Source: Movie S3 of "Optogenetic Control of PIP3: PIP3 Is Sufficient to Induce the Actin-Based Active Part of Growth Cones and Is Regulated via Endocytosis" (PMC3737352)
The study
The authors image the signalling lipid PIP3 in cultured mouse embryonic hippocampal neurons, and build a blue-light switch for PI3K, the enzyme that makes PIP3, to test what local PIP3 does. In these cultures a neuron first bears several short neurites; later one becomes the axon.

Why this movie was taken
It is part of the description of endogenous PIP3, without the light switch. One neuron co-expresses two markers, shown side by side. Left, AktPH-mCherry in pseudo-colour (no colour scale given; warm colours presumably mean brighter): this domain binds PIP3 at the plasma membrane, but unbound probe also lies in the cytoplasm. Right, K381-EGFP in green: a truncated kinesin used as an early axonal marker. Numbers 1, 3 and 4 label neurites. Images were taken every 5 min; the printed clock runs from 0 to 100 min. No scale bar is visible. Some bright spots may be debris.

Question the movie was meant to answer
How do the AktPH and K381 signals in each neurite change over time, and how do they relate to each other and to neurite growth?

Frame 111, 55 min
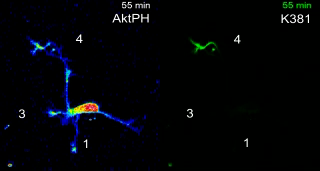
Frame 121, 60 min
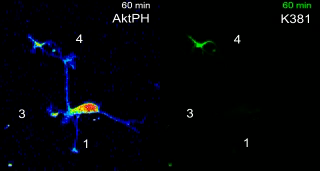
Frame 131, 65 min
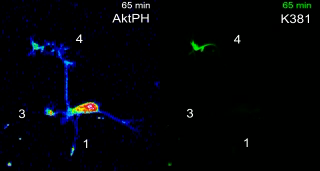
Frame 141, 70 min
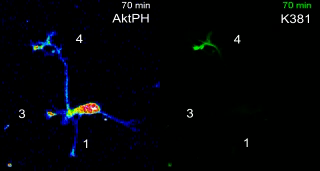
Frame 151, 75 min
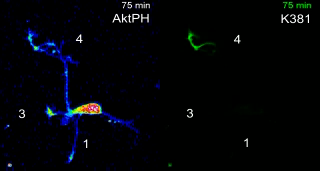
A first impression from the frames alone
Shaft AktPH/protrusion events may recur about every 20 min, including an apparent third event at 95-100 min. At 55, 75 and 95 min the same stretch of shaft below the bend carries an AktPH patch or spot, or a small side spike. Five min later there is a veil (60 min), a tuft (80 min) or a brighter shaft segment (100 min) near the bend. The notes do not describe the 75 min shaft spot or the 100 min bright segment. If these are successive waves, the neuron may have a slow pacemaker near the base of neurite 4. Clear tip advances at 75 and 100 min come roughly one wave transit later. Three weak events at 5 min sampling are little evidence. A weak side spike at 15 min at a similar place could instead mean a fixed protrusion hot spot.

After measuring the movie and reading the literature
One travelling PIP3 patch; 20-minute rhythm unproven
In one neuron, one of three claimed bright patches of a PIP3 probe is seen to travel up the future axon; the other two are a flicker at the bend and a faint spot, so the movie does not establish a 20-minute pacemaker.

The claim joins sightings on the future axon's shaft at 55, 75 and 95 min into waves from a slow pacemaker. The test it needs most, fine sampling over many cycles and cells, cannot be run: this is one neurite, 21 images, 5 min apart. Of the three events, one is seen to travel.

That event is clear. A bright patch sits on the lower shaft at 50 min, the upper shaft at 55 and the bend at 60-65. Its centre moves from 14 to 30 to 41 px from the base and stops, about 1.4-1.9 um/min, near published actin-wave speeds.

The second is a veil returning at the bend at 75-85 min; its centre does not move. The third is a faint spot with a few-pixel spike at 95 min and a brighter bend without a veil at 100. The spots at 75 and 95 exceed anything in neurite 2, though neurite 1 shows peaks as large. Small spikes at 15, 75 and 95 min share one site, which suggests a filopodial hot spot (inference). A flash at 45 min also breaks a regular base-to-tip series.

Over the whole movie there is no significant 20 min correlation (0.19, p=0.16). After 60 min alone it is 0.89, which favours the claim, but that is five pairs chosen after the fact. Random triples of late time points are as evenly spaced in 114 of 364 cases. The authors' length plot does show tip steps at 50-55, 70-75 and 95-100 min, but shaft signal and growth show no positive correlation at any lag from 0 to 25 min that beats chance.

Movie S2, with 1 min sampling, has travelling waves in the parent shaft of its future axon. Automatic peaks there are irregular, 17 and 36 min apart. Thinning it to 5 min often hides a wave or its travel. This weakens my case that event 2 is stationary, so I put one wave plus local flicker at about 0.6 and irregular successive waves at about 0.33. A strict pacemaker stays near 0.05.

The source paper reports PIP3-rich waves from neurite bases and not their timing in this cell. Wave intervals of this order are already published: about 27 min on narrow stripes, 1-2 per hour without pattern, and a soma oscillator at 2.6 per hour. Cause, actin content and PIP3 versus volume were not tested here.

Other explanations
1. Irregular successive waves, event 2 and perhaps 3 being poorly sampled. For: published rates of 1-3 waves per hour, repeated waves in Movie S2, sampling control, late lag-20 correlation 0.89. Against: no lower-shaft patch at 65-75 min, no veil at 100. Probability about 0.33; known biology.
2. Regular pacemaker of about 20 min near the base of neurite 4 that drives tip steps. For: nominal 55/75/95, Fig 2D steps at 50-55, 70-75, 95-100, late lag-20 correlation. Against: events 2 and 3 not seen at the base; flashes at 45, 50 and 55 are 5 min apart; full-movie lag-20 p=0.16; 114 of 364 random triples of late time points are equally spaced within one sample; Movie S2 irregular; shaft-to-growth correlations at lags 0-25 min show no positive peak (best 0.29 at 20 min, p=0.21; -0.61 at 5 min). Probability about 0.05.
3. Fixed filopodial site. For: spikes at y 71-76 at 15, 75 and 95 min. Against: few pixels each. Explains small spikes only; part of the preferred reading.
4. Noise, focus or thickness for all events: rejected for event 1; not excluded for the 95-100 min brightening. Probability as the whole explanation about 0.02.

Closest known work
Nearest: PMC13538037 (opened, passages read; Nature 2026): soma-initiated oscillator, actin waves 2.6 +/- 0.7 per hour, 25 +/- 7.5 min extension-retraction interval, tip extension after arrival, different neurite chosen stochastically. Same: slow generator of waves and tip steps. Differs: actin marker, soma origin, many cells.
PMC5372798 (opened): inter-wave interval per neurite 27.1 +/- 16.8 min on 2 um stripes, 91 min on 6 um.
PMC4805541 (opened): 1-2 waves per hour, 2-3 um/min, no obvious pattern, outgrowth mostly concomitant with arrival at DIV1.
PMC5741660 (opened): 2-3 per hour, 2-3 um/min; says waves do not boost outgrowth.
PMC3737352 (source, opened): PIP3 in such waves, no intervals.
Left as new: only an unproven timing of PIP3-probe events in one neurite after K381 had committed to it.

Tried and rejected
Full-movie autocorrelation: no 20 min peak (p=0.16). Late-only autocorrelation: 0.89 from 5 pairs, reported but not accepted as evidence of a period. Shaft-to-growth correlation at lags 0, 5, 10, 15, 20, 25 min: 0.20, -0.61, 0.02, 0.18, 0.29, -0.29 (lengths read by eye from Fig 2D). A 10-15 min delay would fit the 75 min step but not the 55 min step, which occurs while the patch is mid-shaft. My by-eye 31-37 min intervals in Movie S2 were not reproduced by automatic peaks, so I no longer state a regular interval there. Geodesic tip tracking failed before 35 min and at 60 and 80 min. Bright round particles in Movie S2 were not counted.

